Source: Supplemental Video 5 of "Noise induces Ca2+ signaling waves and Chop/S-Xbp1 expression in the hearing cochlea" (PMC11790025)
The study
The authors expose mice to loud noise, then measure stress-gene expression in the cochlea and film calcium in hair cells or supporting cells, to test how noise exposure relates to calcium handling and cell stress in the hearing inner ear.

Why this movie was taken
It is the noise-exposed case for supporting cells of the mature cochlea. The explant is from an 8-week-old Sox2Cre-GCaMP6f mouse, taken immediately after exposure to 98 dB SPL, 8-16 kHz noise, a level used as a model of temporary hearing threshold shift. Supporting cells express the cytosolic calcium sensor GCaMP6f (green, brighter when calcium rises). No drug or ATP is stated to be added. Single panel, line-scanning confocal optical sections of the apical turn, 60x water objective. Labels: IS, inner sulcus; PC, pillar cells; DC, Deiters' cells; OS, outer sulcus. Successive images are 2 s apart; the printed clock runs from 0 to 196 s, part of a 600 s recording. The file repeats images, so many frames are duplicates. Scale bar 20 µm.

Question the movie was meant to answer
What calcium activity, if any, do supporting cells of the mature cochlea show after noise exposure, in which regions, and how does it behave over time and space?

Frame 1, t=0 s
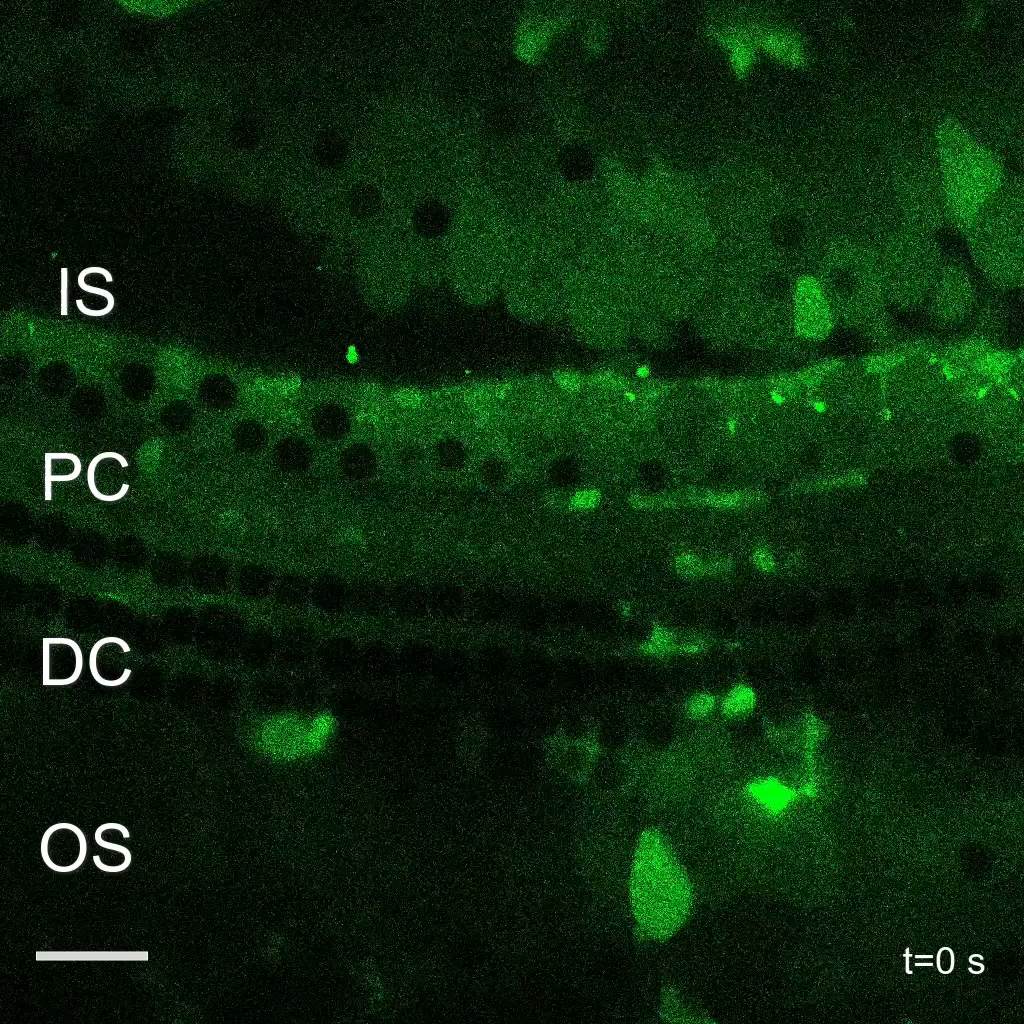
The mature organ of Corti is a strip of sensory hair cells held in a mosaic of supporting cells: inner sulcus cells on one side, then pillar cells, Deiters' cells cupping the outer hair cells, and outer sulcus cells. Supporting cells brace the hair cells and, being widely coupled by gap junctions, share ions and small messengers such as IP3. In the immature cochlea, ATP released from supporting cells acts on purinergic receptors, releases stored calcium and drives waves from cell to cell. Whether adult supporting cells do this after noise, with no agonist stated to be added, is the question here.

In this explant GCaMP6f reports cytosolic calcium, and the tissue is already uneven at the start. Most Deiters' and outer sulcus cells are dim, and rows of dark round profiles among the Deiters' cells are probably outer hair cells without detectable sensor. Yet bright cells and processes line up radially from the pillar region through the Deiters' rows to the outer sulcus, including one intensely bright outer sulcus cell. That alignment could be a calcium signal already crossing several cell types, but one frame cannot separate it from stable differences in sensor expression, focal depth or damaged cells with high calcium. Isolated bright cells elsewhere carry the same ambiguity.

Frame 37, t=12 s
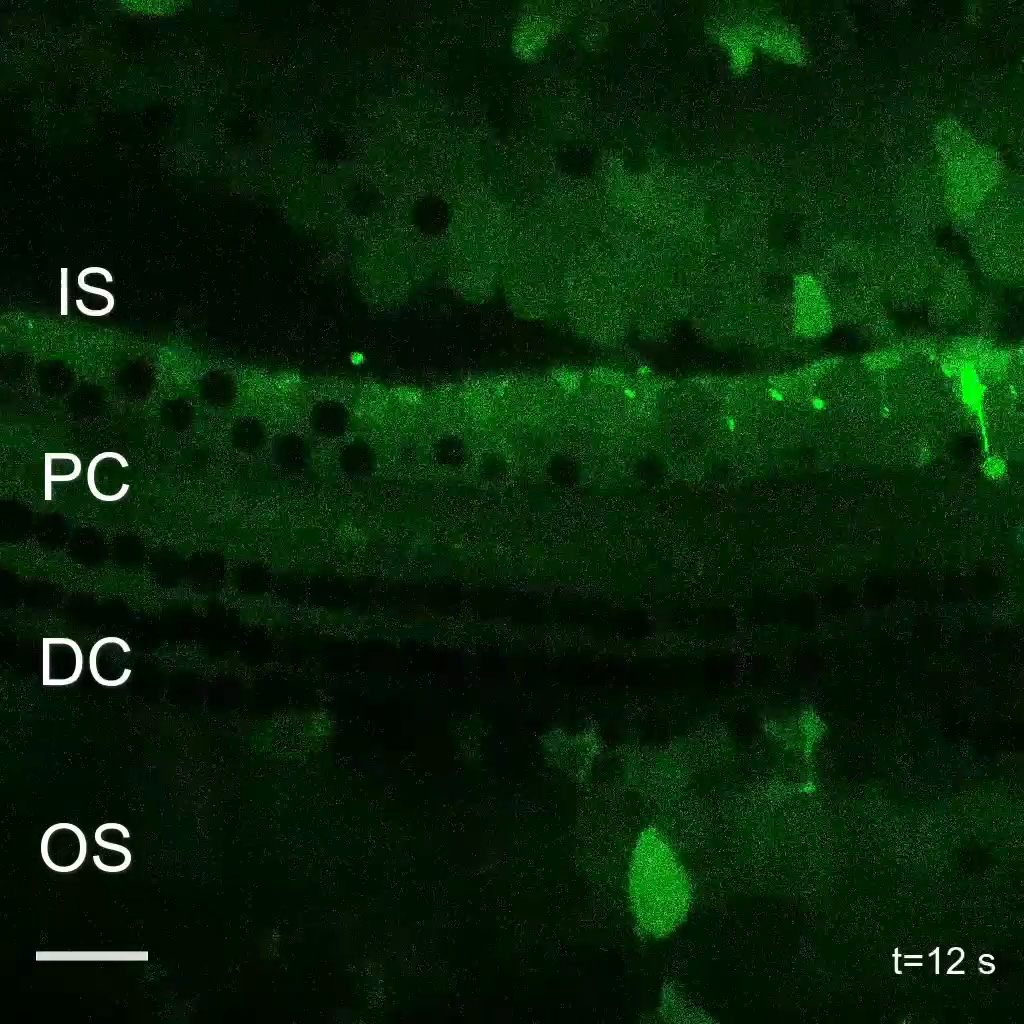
Supporting cells of this adult, noise-exposed explant are signalling with calcium, and no agonist is stated to have been added. The radial line of bright cells was largely a real transient: the pillar and Deiters' parts fade by 4-6 s, while the intensely bright outer sulcus cell holds until about 8 s and is dark by 12 s. Stable neighbours argue against focus drift. The elongated outer sulcus cell and several inner sulcus cells stay bright, so they probably differ in sensor level or resting calcium.

As the radial signal ends, narrow cells at the inner edge of the pillar region light up from 4 s. Brightness then appears in successive cells along the organ, ending at 12 s in one with a thin process and bulbous end, perhaps an inner phalangeal or border cell. The leading edge covers roughly 20-25 µm in 8 s, about 3 µm/s. Such stepwise recruitment suggests cell-to-cell spread, perhaps by IP3 through gap junctions or released ATP; neither is tested here.

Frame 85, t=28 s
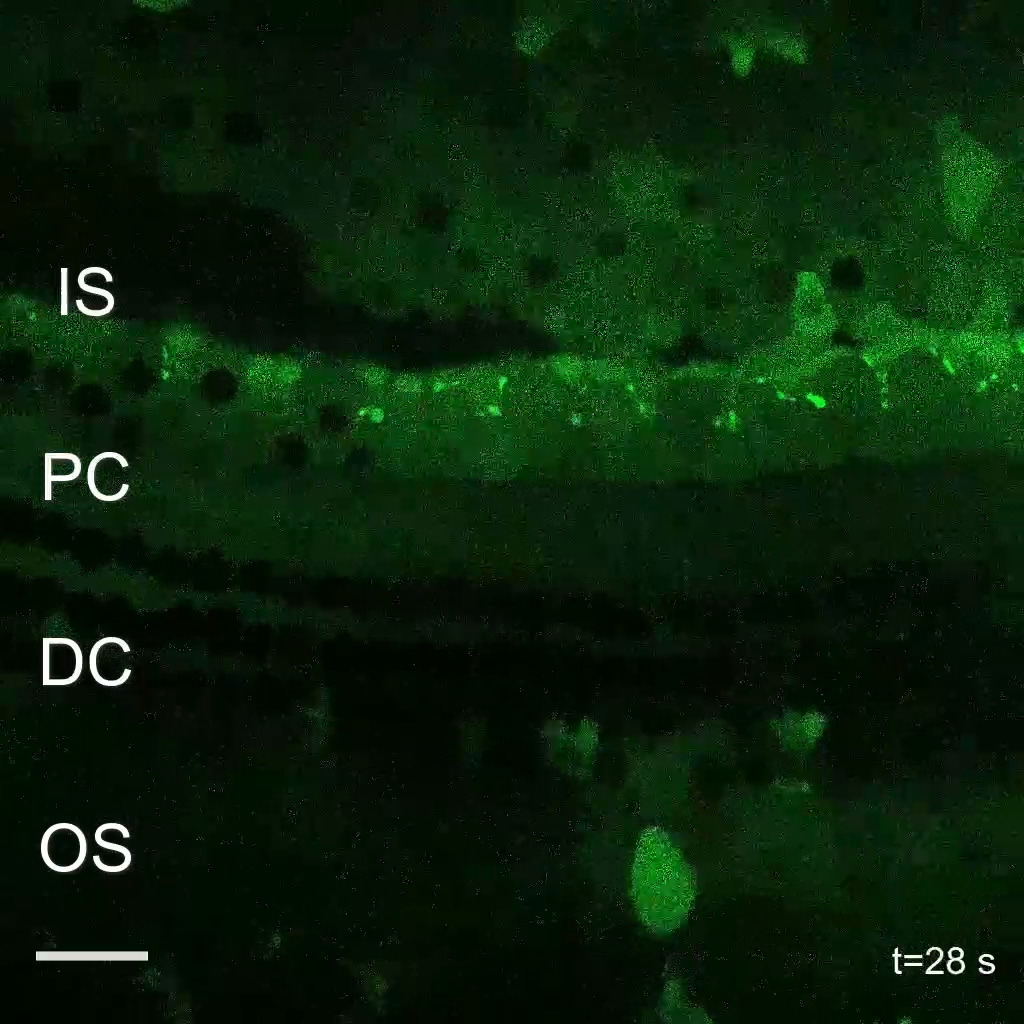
The wave along the inner edge of the pillar region ends here, and its last recruited cell clears its calcium within seconds. The bulbous end is dim by 14 s and the thin process by 16 s, leaving only a shrinking bright patch in the cell body, which is gone by 20 s. The finest parts probably recover first because they have more membrane, and so more pump and exchanger capacity, per volume. SERCA uptake may also contribute; neither is tested here. No further cell is clearly recruited, although the signal could have continued beyond the field.

The bright specks and short processes now lining that edge are not good evidence of a new wave. They become prominent together by 20 s and then persist, just as the dark round profiles change across several regions, so a focus shift probably exposed them. The outer sulcus cell and bright inner sulcus cells stay lit, fitting stable sensor level or resting calcium. Deiters' cells remain quiet, so activity here is brief and intermittent.

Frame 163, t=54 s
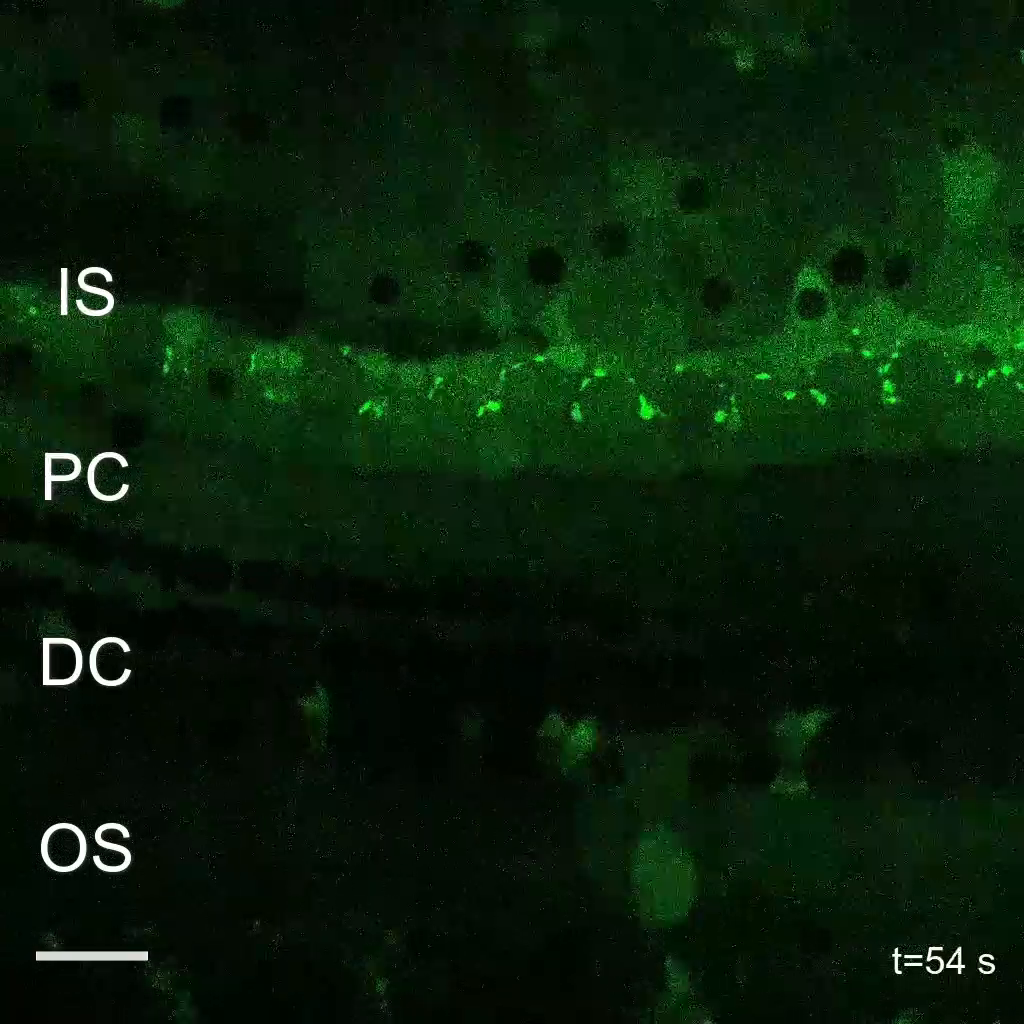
The supporting cells enter a quiet interval: no cell flashes and recovers, and no brightness passes between neighbours in the frames seen from 28 to 54 s. The earlier waves are therefore intermittent events rather than continuous signalling, and the Deiters' cells show no new rise.

The slow changes mostly fit drifting focus. Dark discs sharpen across the inner sulcus, including one that appears inside a bright cell by 32 s, so these are probably nuclei excluding the cytosolic sensor. Meanwhile the specks along the inner edge of the pillar region resolve into persistent, beaded threads. They could be fine supporting-cell processes, or nerve fibres near the inner hair cells if Cre expression includes neurons; their steady brightness does not show calcium activity.

The elongated outer sulcus cell dims gradually, so my earlier reading of it as stable needs correcting. It may be leaving focus or slowly clearing raised calcium, a much slower course than the earlier transients.

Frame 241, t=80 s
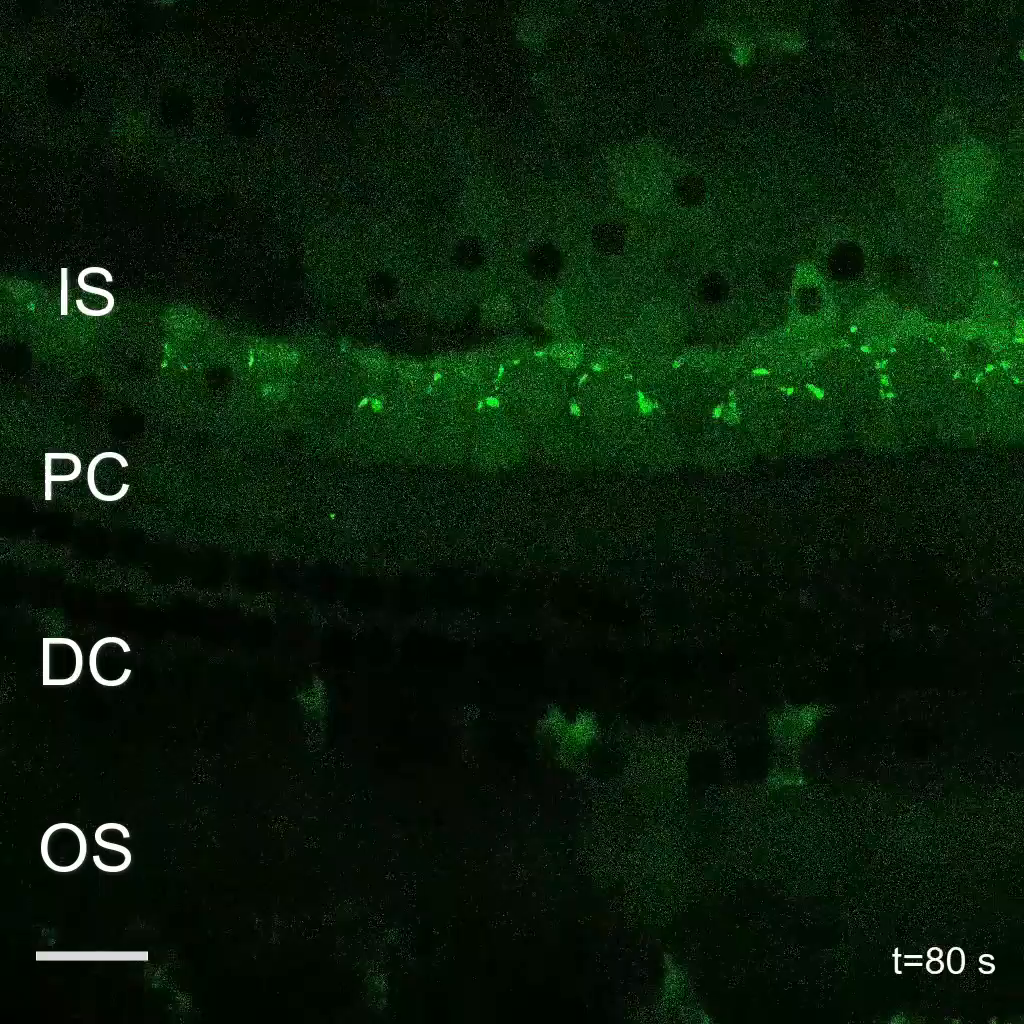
The elongated outer sulcus cell sinks almost to the level of its neighbours, but this movie cannot show that it does so by clearing calcium. Its fall is smooth, without a plateau or a sudden drop: about half of its 28 s brightness remains at 56 s, under a third at 80 s, and a faint excess over the surrounding cells is still there. Meanwhile one compact bright cell between the Deiters' and outer sulcus regions has brightened by more than half since 28 s, so the optical section is probably still drifting slowly. Inner sulcus cells lose about a fifth, which fits focus or bleaching.

The elongated cell loses far more than that. It may be clearing raised calcium over tens of seconds, losing sensor because its membrane is damaged, or leaving the focal plane; these are not separable here. If calcium is falling, its course is far slower than the earlier transients, and the trigger preceded the recording.

Elsewhere the quiet interval continues: no wave starts, Deiters' cells stay dim, and the beaded threads stay steady, so this cell's decline recruits no neighbour.

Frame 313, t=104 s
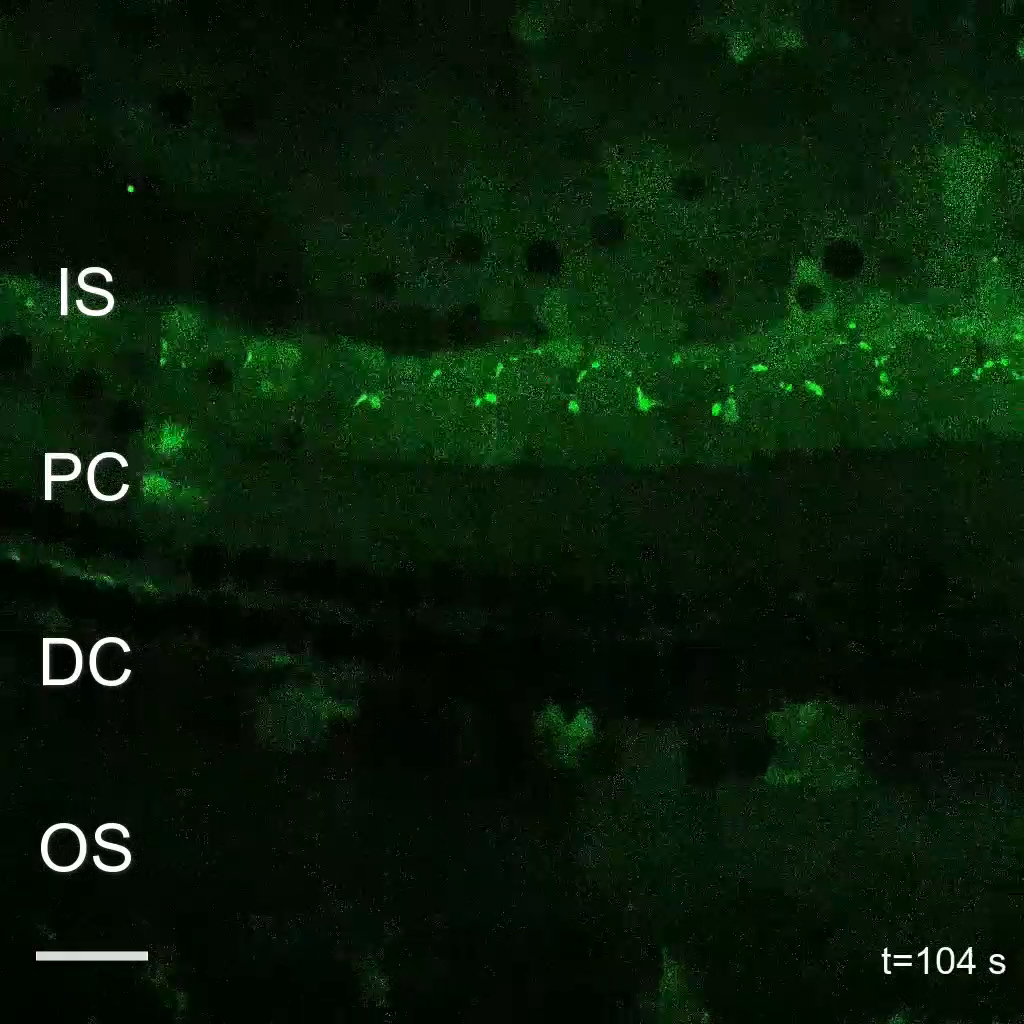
The quiet interval ends with new calcium rises in several supporting-cell types within a single 2 s step. Through 102 s no region changes clearly. By 104 s two patches are bright in the pillar region, along with a thin line between the outer hair cell rows, probably Deiters' cell phalangeal processes or other fine supporting-cell processes, and a diffuse patch beyond those rows. The steady beaded threads and inner sulcus cells argue against a focus shift.

These sites again form a rough radial band, about 50 µm from the pillar patches to the outer one. Covering that within 2 s would need roughly 25 µm/s, far faster than the earlier 3 µm/s wave. A shared trigger such as released ATP, several starting points or spread outside this optical section are therefore plausible; none is tested.

About 90 µm along the organ, a cell lights beside a compact bright cell near the outer sulcus, with no lit path between, so it may be a separate event. The compact cell between these two sites does not respond.

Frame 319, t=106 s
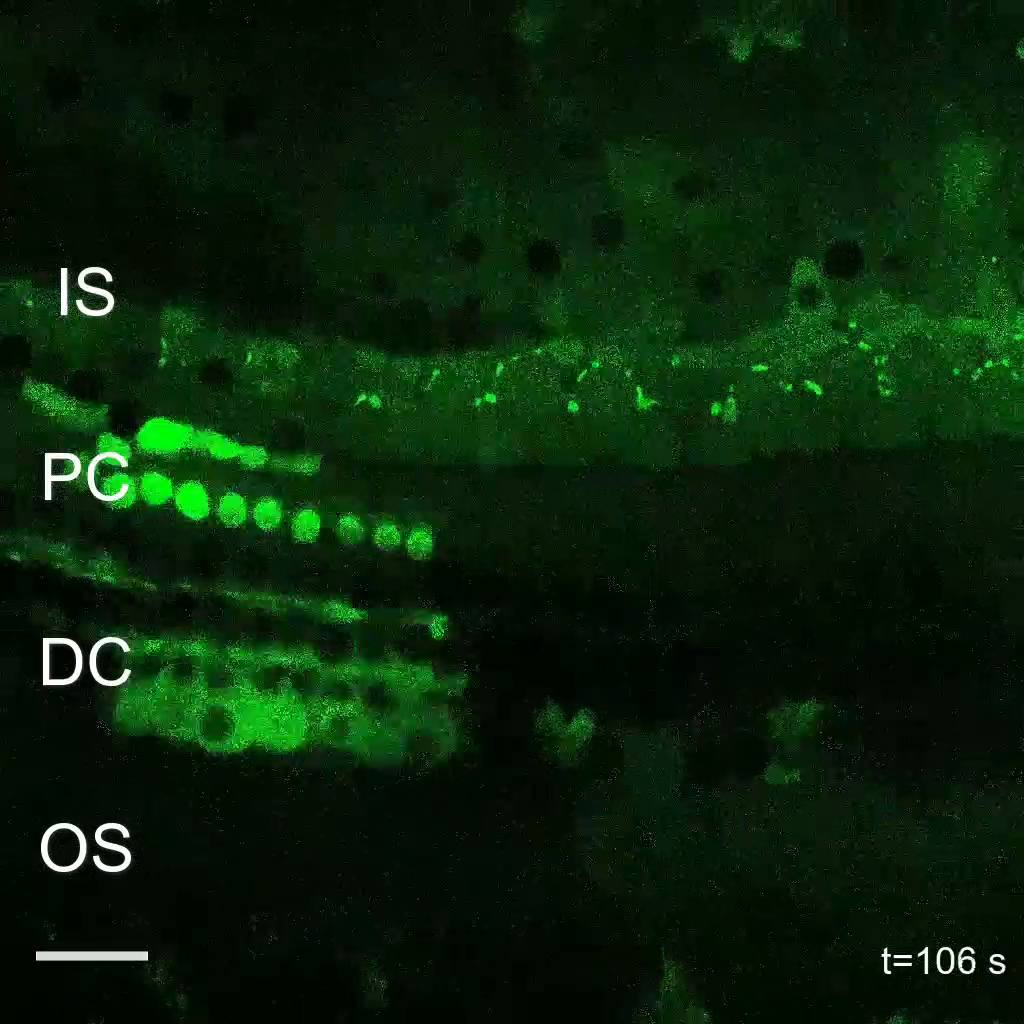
The rises at 104 s were the start of a coordinated calcium wave, now spreading in both directions along the organ through pillar and Deiters' cells. Within 2 s, two rows of separate pillar-cell profiles light up. The longer row gains about 40 µm toward the quiet part of the organ (roughly 20 µm/s), while Deiters' signal extends about 20-25 µm each way. Pillar cells are brightest near the first site and dimmer at the front, as expected if later recruits are still rising.

Far ends in the longer pillar row and Deiters' region nearly align, suggesting a shared or coupled signal. Gap-junctional IP3, extracellular ATP, or both could provide it. Dark discs among Deiters' cells, probably sensor-free outer hair cells or nuclei, stay unlit.

Inner and outer sulcus cells do not join, so the wave is regionally restricted. The distant brightening near the outer sulcus has already shrunk, supporting a separate, brief event.

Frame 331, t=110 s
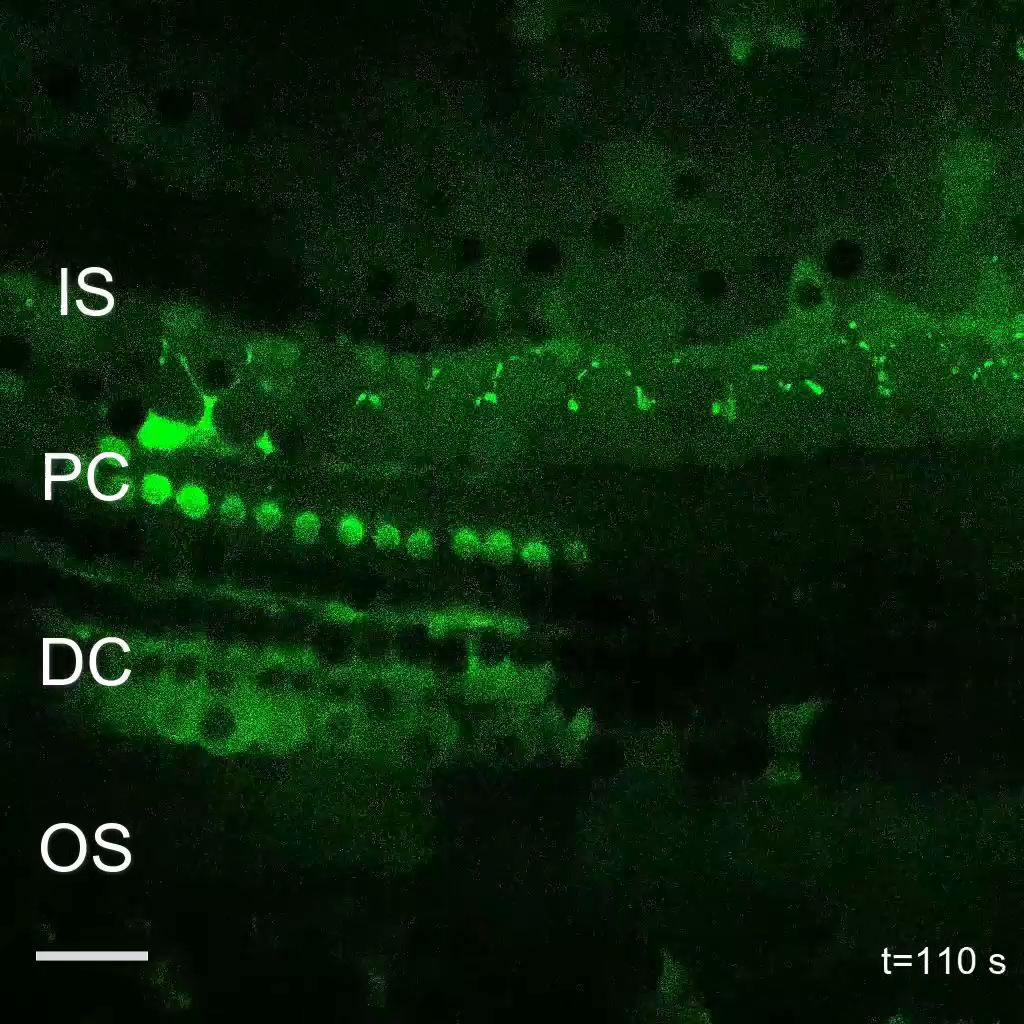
The wave keeps recruiting pillar and Deiters' cells along the organ, while cells behind it already clear their calcium. The outer end of the longer pillar row advances about 20 µm by 108 s, then only about 8 µm by 110 s, roughly 10 slowing to 4 µm/s. A diffusible messenger weakening with distance would explain this, without distinguishing IP3 from ATP. Each far-end profile starts dim and brightens next frame, whereas several older ones fade, as do Deiters' cells near the start.

The inner pillar row dims except for its brightest cell. Beside it, by 110 s, a cell lights up with a branching process around a dark disc, probably an inner phalangeal or border cell embracing an inner hair cell. Its branches meet two specks seen earlier, favouring supporting-cell processes over nerve fibres there.

A faint glow beside the Deiters' cells hints that nearby outer sulcus cells are joining, making my claim of strict regional restriction uncertain.

